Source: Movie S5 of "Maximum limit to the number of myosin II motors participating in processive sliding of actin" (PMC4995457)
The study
The authors use an in vitro motility assay with proteins purified from chicken pectoralis muscle. Heavy meromyosin (HMM, a motor fragment of myosin II) is fixed to a nitrocellulose-coated coverslip, actin filaments are laid on it and ATP is added. They vary HMM density and ATP concentration and measure the length and velocity of the filaments.

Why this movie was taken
To follow individual filaments at high time resolution. HMM was applied at 250 µg/ml, with 2 mM ATP, at 30 °C. Actin is labelled with TRITC-phalloidin and appears bright on a dark background; HMM is unlabelled and not visible. Single-panel, greyscale epifluorescence, 60X objective. Listed as acquired at 100 frames per second (10 ms per frame) and displayed at 20 fps. No scale bar or clock is visible in the frames checked.

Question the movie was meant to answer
How do the position, shape and length of individual actin filaments behave over time on the HMM-coated surface with ATP?

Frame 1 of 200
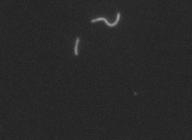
This is the smallest working piece of muscle contraction: actin filaments lying on a bed of skeletal myosin II motor fragments. Each unlabelled, two-headed HMM molecule is fixed to the coverslip. Its heads bind actin, swing a few nanometres as they release phosphate and ADP, and let go when new ATP binds. Because the motors are anchored and walk toward the barbed end, the filament is what should travel, pointed end first. In other work with fast skeletal HMM at saturating ATP near 30 °C, filaments glide at several micrometres per second, so 10 ms sampling can test whether motion is smooth or interrupted. Phalloidin stabilises the actin, so a real loss of length would more likely mean motor-driven breakage than depolymerisation.

Two clearly resolved filaments lie on the surface, a long one bent into an S and a shorter, nearly straight one; a faint speck farther away may be a tiny actin fragment. Both filaments are in focus along most of their length, consistent with HMM holding them near the glass. Actin is stiff over micrometres, so the S-bend probably records a curved path or uneven motor forces, though thermal bending before attachment could also contribute. One frame cannot show motion or which end leads.

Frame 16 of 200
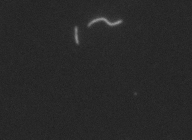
HMM now shows that it is working: both filaments glide lengthwise over about 150 ms at the listed rate. The short filament moves away from its starting place by more than half its own length, slowing in the second half. The long filament advances toward the short one at roughly half that average rate. Its arm ahead of the bends lengthens by about what the trailing arm loses, while the bends stay nearly in place, so the actin is threading through a curve held by motors. This supports a path-derived S-bend. If polarity follows the usual rule, the leading tips are pointed ends.

The long filament's trailing end also swings sideways late, opening its curve. A few heads probably let go there, allowing stiff actin to straighten, though thermal motion could contribute. Uneven motor engagement or resisting heads might explain the speed differences. Neither filament clearly shortens, so there is no sign of breakage. The faint speck stays fixed, arguing against stage drift.

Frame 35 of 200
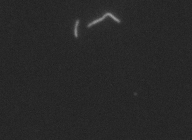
HMM motion now looks clearly intermittent: both filaments stall, then only the short one breaks free. The short filament barely advances for about 130 ms while its ends rock and its curvature flips, so it is probably held at few points with thermally mobile ends. It then slides lengthwise by roughly a third of its length, mostly in the last 30-60 ms. At 2 mM ATP, working heads should release within milliseconds, so a damaged, slow-releasing head is a plausible brake; too few driving heads could also stall it.

The long filament's leading tip stays put while its mid-portion moves sideways into a growing crest and its trailing arm swings across, replacing the S with one sharp bend. Probably the tip is held while motors behind it keep pushing, buckling loosely attached actin, with thermal motion contributing. Its contour length is essentially unchanged, so it bends without breaking. This corrects my earlier reading: the S was not simply a fixed path held by motors.

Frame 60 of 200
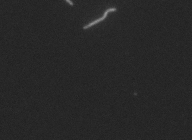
HMM now carries the short filament in a sustained run, so its earlier stall was temporary. It speeds up within the first 40-80 ms, then keeps a nearly even pace, and its trailing end covers about two of its lengths in 250 ms. Its leading end veers and the rest bends round after it, as expected when thermal wobble of the free tip decides which heads it meets next. It loses apparent length only because it is leaving the field.

The long filament's whole leading arm stays put for about 210 ms while its trailing end creeps forward and the crest behind the arm tightens into a hook. That strengthens the buckling idea, but places the hold along the arm rather than necessarily at the tip. In the last 40 ms the tip advances and the hook opens into a shallow S, with no clear change in contour length. Probably a resisting head detached, letting motor force and stored bending energy drive the actin forward.

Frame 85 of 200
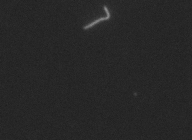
HMM has lost its grip on forward motion again: the long filament's leading arm stays put for the full 250 ms, so the slip in the last note was brief and the motion is stick-slip. The arm neither pivots nor wobbles much at its tip, so it is probably held at more than one point, unlike the rocking short filament earlier.

Behind the hold, the S changes in two phases. For about 130 ms the trailing end creeps inward and the middle bend sharpens, as expected if motors push actin against the hold. Within the next 40 ms the trailing arm swings across, losing its rear bend; the remaining corner then bulges outward into an acute hook. Probably rear heads detached and elastic actin straightened, with motor force or thermal motion carrying it onward. Contour length is essentially unchanged, so this bend has not severed it.

The short filament glides out of the field within the first 80 ms, so the stall is local to the long filament.

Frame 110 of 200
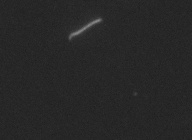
HMM releases the long filament from its stall, and the filament changes from bending in place to gliding. For the first 120 ms or so the leading end stays put, extending the hold to roughly 370 ms. Behind it the trailing arm swings outward, opening the acute hook, and a second bend appears, restoring a compact S. Motors still pushing the rear against the hold would do this, though thermal swinging of a loose tail could contribute.

Over the next 40-50 ms the leading tip starts forward as the trailing arm swings into line, so release and straightening come together. Probably a resisting head lets go, and pulling motors plus the actin's stored bending energy remove the bends. The nearly straight filament then glides along its axis, advancing almost half its length in about 130 ms. Its contour length is little changed, so sharp bending still has not broken it. Finally the leading tip veers sideways, probably because its free end wobbles onto new heads, although a fresh snag could bend it too.

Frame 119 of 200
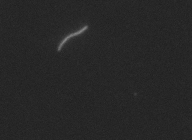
HMM keeps the long filament in a sustained glide, and its free tip steers. The front and rear ends each advance by about 40% of the filament's length in 90 ms. At the listed frame rates this is at least twice as fast as filaments glide in the paper's other 2 mM ATP movies, so the true times may be longer than those given. With the two ends keeping pace and contour length unchanged, there is no sign of a held front compressed from behind, which makes the fresh snag suggested in the last note unlikely.

The tip's small bend relaxes over the first 30 ms, then the tip turns the same way again and draws the front half into a broader curve. Thermal wobble of the unattached tip probably decides which heads catch it next. Behind it, the body threads through the turn and the rear stays close to the path already taken, so enough heads probably guide it to limit sideways swinging. The same filament earlier buckled behind a hold, so its S shapes have more than one origin: this one is largely a record of its path.

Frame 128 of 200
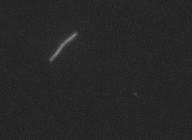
HMM carries the filament through another uninterrupted stretch of gliding, and the actin straightens as it goes. Both ends advance by about a third of the filament's length in 90 ms, with no pause or recoil and no clear loss of contour length. Heads therefore probably release quickly enough to avoid another lasting hold, although individual detachments cannot be seen.

The rear bend of the S opens within about 30-60 ms, leaving a single shallow arc. The rear end runs down its old track, but the middle cuts slightly inside the former crest. That qualifies the last note: the body records its path only loosely. Probably the heads along it are too sparse or short-lived to fix every bend, so stiff actin relaxes between attachments.

The leading tip briefly kinks away from its turn at about 30 ms, realigns, and then heads on nearly straight. This small reversal fits thermal steering of a free tip better than a fixed curved track.

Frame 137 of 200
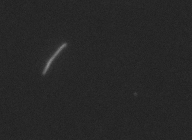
HMM keeps the filament gliding, but the pace is not uniform. Both ends advance by about 40% of the filament's length over 90 ms, with a slower stretch at roughly 30-60 ms, when both fall to a little over half their earlier rate, and then recover. Because the ends slow together, their separation barely changes and no hook forms, this differs from the earlier stalls in which motors buckled actin behind a held front. Probably resisting heads briefly added drag, or fewer driving heads were engaged, though the dip is short enough to be partly thermal movement.

As the filament slows, its leading tip bends further into the existing turn, then swings partway back out as gliding recovers. The body therefore does not thread through that bend, so the tip was probably only briefly caught or thermally deflected, and stiff actin sprang straighter. Contour length is essentially unchanged, with no sign of breakage.

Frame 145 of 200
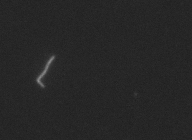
HMM's smooth run ends here: the filament's front is caught while motors behind keep pushing, so the actin buckles. For the first 40-50 ms both ends advance together, about 1.4 times faster than their average over the previous 90 ms, and the tip bends further into its turn. The leading tip then nearly stops, while the rear continues, somewhat slower at first, so the ends draw closer without clear loss of contour length. The catch therefore comes abruptly, out of a fast glide with no gradual slowing before it.

Within the last 30 ms the slack becomes a roughly right-angled corner about a quarter of the filament's length behind the tip, with a gentler S along the body. The corner moves outward and the arm ahead pivots without lengthening, which argues against actin simply threading through a turn. Probably one resisting head, or very few, holds near the tip and acts as a hinge; the earlier, steadier arm suggested several holds. Thermal wobble may have brought the tip onto that head, but so sharp a bend in stiff actin probably needs motor force. The continuous contour gives no sign of breakage.

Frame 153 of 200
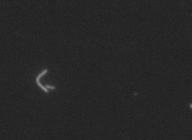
The filament breaks at its sharp corner, most likely because HMM keeps pushing it against its slowed front. For about 40 ms the front arm pivots while the rear keeps advancing, and the corner rounds and brightens, probably where actin overlaps in a tight fold or the pieces have just separated. By about 50 ms it forks, and by 70 ms a short piece lies apart. It matches the old front arm, about a quarter of the original, and the two lengths add up to roughly the original. That favours breakage over depolymerisation or a new arrival. In other work, skeletal HMM fragments gliding actin at millimolar ATP by motor force alone (PMC7948409). Here strain at the bend probably snapped subunit contacts despite phalloidin, but no force is measured and light damage may have weakened them.

Both pieces keep moving, so each probably still engages working heads. The longer piece's new front runs past the fragment while its body threads through a stationary bend. The original tip creeps, then moves faster, so its hold was weak or brief. Another filament reaches the field edge; its origin is unclear.

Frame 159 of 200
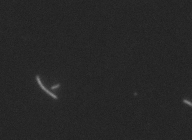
HMM now drives the two pieces independently, so cutting the filament has freed the longer one from its slowed front. That piece advances at a steady pace by about 40% of its own length in 60 ms, close to the intact filament's earlier gliding speed. This fits speed being set mainly by how fast heads detach, provided enough are engaged. Its bend first threads through, then opens to a shallow arc as the tail swings outward, so the actin probably relaxes where few heads hold it.

The short fragment covers only about half that distance and turns by roughly 35°, mostly during the middle 30 ms, then nearly stops. Probably so few heads reach it that one or two act as a pivot, with thermal motion helping it turn. Both pieces keep their lengths, with no sign of further breakage.

The newcomer extends into the field against the longer piece's direction, which argues against fluid flow and for motors following each filament's polarity.

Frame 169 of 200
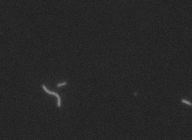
HMM now slows the longer piece at its new front, so cutting it free from the old hold gave only a brief reprieve. Both ends advance together for about 30 ms. The front then drops to a creep, while the rear slows more gradually and picks up again in the last 20 ms. With contour length essentially unchanged, the ends draw closer and the shallow arc becomes an S with a rounded bend near the front. Probably a resisting head near the tip takes the load while motors behind keep pushing. The arm ahead of the bend lengthens a little, so this looks like drag with some threading through a turn, gentler than the sharp corner that broke.

The short fragment resumes gliding along its axis, covering roughly 80% of its length and moving fastest at the end, so its pause was temporary. The newcomer advances briefly, then stalls while its visible part rocks, probably with few heads holding its tip. All three filaments share one surface and one ATP supply, which points to local head engagement as the cause of their different pauses.

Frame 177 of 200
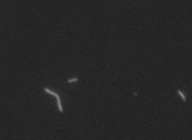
HMM lets the longer piece advance briefly, then nearly all forward motion stops. Both ends move together for about 30-40 ms, covering most of an advance of less than a fifth of its length. The rear curve opens while the arm ahead of the main bend lengthens, so stored slack relaxes and some actin threads through the turn. For the remaining 40 ms both ends barely move, yet the bend does not tighten as it did behind earlier holds. Little compression is therefore reaching the front; probably resisting heads act along the body, or too few heads are driving.

The short fragment meanwhile covers about 1.4 times its own length, its axis tilting one way and then back, probably thermal steering with few attachments. The newcomer escapes its stall, swings by about 30° and glides wholly into the field, revealing a similarly short filament. Both outpace the longer piece, so more actin for heads to bind does not guarantee faster motion: it may also recruit more brakes.

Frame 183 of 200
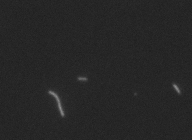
HMM ends the longer piece's stall front-first. For the first 30 ms the leading end stays almost in place while the rear arm swings sideways and the bend tightens, so a little compression does build up, which last note's view of the stall missed. Rear heads probably let go, allowing thermal motion or motor push to swing that arm. The front then advances by about 15% of the filament's length in 30 ms. The rear follows late and speeds up as the bend opens into a shallow curve. Contour length is unchanged, so a resisting head probably let go ahead of the bend; front motors and stored elastic energy then take up slack.

The fragment travels about its own length, slowing briefly as it turns by roughly 25°, probably pivoting on few heads. The newcomer glides steadily at a similar pace. Once free, the longer piece's front matches both, so its earlier lag reflects intermittent holds more than a slower gliding speed for longer actin.

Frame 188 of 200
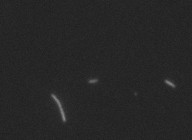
HMM pulls the longer piece's slack out and then lets it glide only slowly. For about 20 ms the front advances at close to the fragment's pace, while the rear follows at under half that rate and the bend opens into a shallow arc. The front then hesitates for 10-20 ms as the rear creeps on, before both ends move at a modest, nearly equal pace. No new hook forms and contour length is essentially unchanged, so drag is probably spread along the filament by resisting heads, with no firm hold at its tip. This qualifies the last note: the front matched the short filaments mainly while slack was being released.

The fragment travels about 1.2 times its own length in 50 ms. Its axis tilts slowly one way, then snaps back by 25-30° in the last 10 ms without a pause in travel, probably thermal pivoting on very few heads. The newcomer turns by about 20° while covering roughly 80% of its length, so its steering need not stop gliding either.

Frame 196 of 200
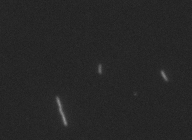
HMM keeps the longer piece on a slow creep that ends in a sudden straightening. Its front advances only about 15% of the filament's length in 80 ms, and its rear bend sharpens slightly at first. Between roughly 50 and 70 ms, the rear arm swings into line and the front makes its quickest advance, before both ends nearly stop again. Probably resisting heads near the rear let go, so stored bending energy straightened the actin and drag eased. The renewed pause suggests other brakes remain, supporting the idea of spread-out drag. Contour length is essentially unchanged.

The fragment covers about 1.7 of its lengths while turning roughly 80° in one direction, without stopping. Its path curves with its axis, so motors are probably driving it along each new heading rather than spinning it in place. With so few heads reaching it, thermal swings probably reset its direction easily; one turn cannot show a bias. The newcomer slows sharply for the first 30 ms, then recovers, covering about 95% of its length in all and turning nearly 30°, largely in the last 10 ms.

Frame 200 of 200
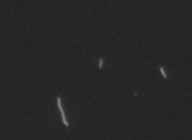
HMM leaves the longer piece stalled as the movie ends, while both short filaments keep gliding. The piece makes almost no lengthwise advance in 40 ms, but its two ends bend in turn: the rear gradually over the first 30 ms, the front abruptly in the last 10 ms. The middle shifts little, and the ends draw only slightly closer with no clear change in contour length. Probably resisting heads hold the body while loosely attached ends swing thermally; slight compression by motors could add to the bending. That supports spread-out drag rather than a single hold at the front.

The fragment covers about two-thirds of its length, a little slower than its recent pace, tilting by only 10-15°, so its earlier large turn does not continue as a steady rotation. The newcomer covers about a third of its length, somewhat slower than before, and rocks as it goes, probably on few heads. These differences on one shared surface again point to local head engagement, not ATP supply, as what sets each filament's motion.

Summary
HMM heads fixed to the glass bind actin, pull and let go with ATP, so the filaments glide. Motion here is stick-slip. From about 0.15 to 0.97 s, the long filament is mostly held at its front, with a brief slip near 0.6 s; its rear keeps pushing or swinging, folding it into hooks. A shorter neighbour stalls, breaks free and leaves by about 0.7 s. The long filament then straightens and glides almost continuously until about 1.41 s, its free tip setting the path. Its tip is caught again at its fastest glide, a sharp corner forms by 1.44 s, and the filament breaks there at about 1.5 s. The longer piece briefly runs freely, then creeps and stalls from about 1.6 s. The short fragment and a short newcomer, despite pauses, travel farther during that period. Probably, local balance between driving and resisting heads sets each filament's motion, since all share one surface and ATP supply.

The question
The movie answers this partly. Position advances in runs and stalls: the long filament is held in frames 60-98, glides in frames 99-142, is caught and breaks by frame 152, and its longer piece slows again after about frame 162. Shape changes within a few frames, through threading around turns, buckling behind holds (frames 85 and 145) and straightening on release. Length stays nearly constant except for one abrupt break in frames 145-153, where the two pieces add up to roughly the original. That favours motor-driven fragmentation over gradual shortening. Without a scale bar, speeds and lengths are only relative. Times rest on the listed 100 frames per second; at that rate gliding is at least twice as fast as in the paper's other 2 mM ATP movies at their listed 20, so real times may be longer. With three filaments and one fragment, one break and one condition, the movie cannot give rates or show how HMM density or ATP affects them.

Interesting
1. Sharp bending does not always break actin. The filament survives a tight hook near 0.84 s but breaks at a corner near 1.5 s. Weak spots, light damage or accumulated strain could explain this. I am confident of the break, unsure of the cause. Vary light dose and oxygen scavenging, and measure curvature before many breaks.

2. Holds seem to differ. The front arm stays steady near 0.6-0.85 s, pivots near 1.45 s, and the final piece seems held along its body. This could reflect several, one or distributed resisting heads. Moderately sure of the patterns, unsure of the number. Add known doses of inactive heads, or remove them by actin affinity, and map where holds recur.

3. Late on, short filaments outpace the longer piece, and the fragment turns about 80° without stopping (frames 188-196). Longer actin may recruit more brakes, while few attachments ease turning. Low confidence with three filaments. Track many lengths at several HMM densities, scoring pauses separately from gliding speed.

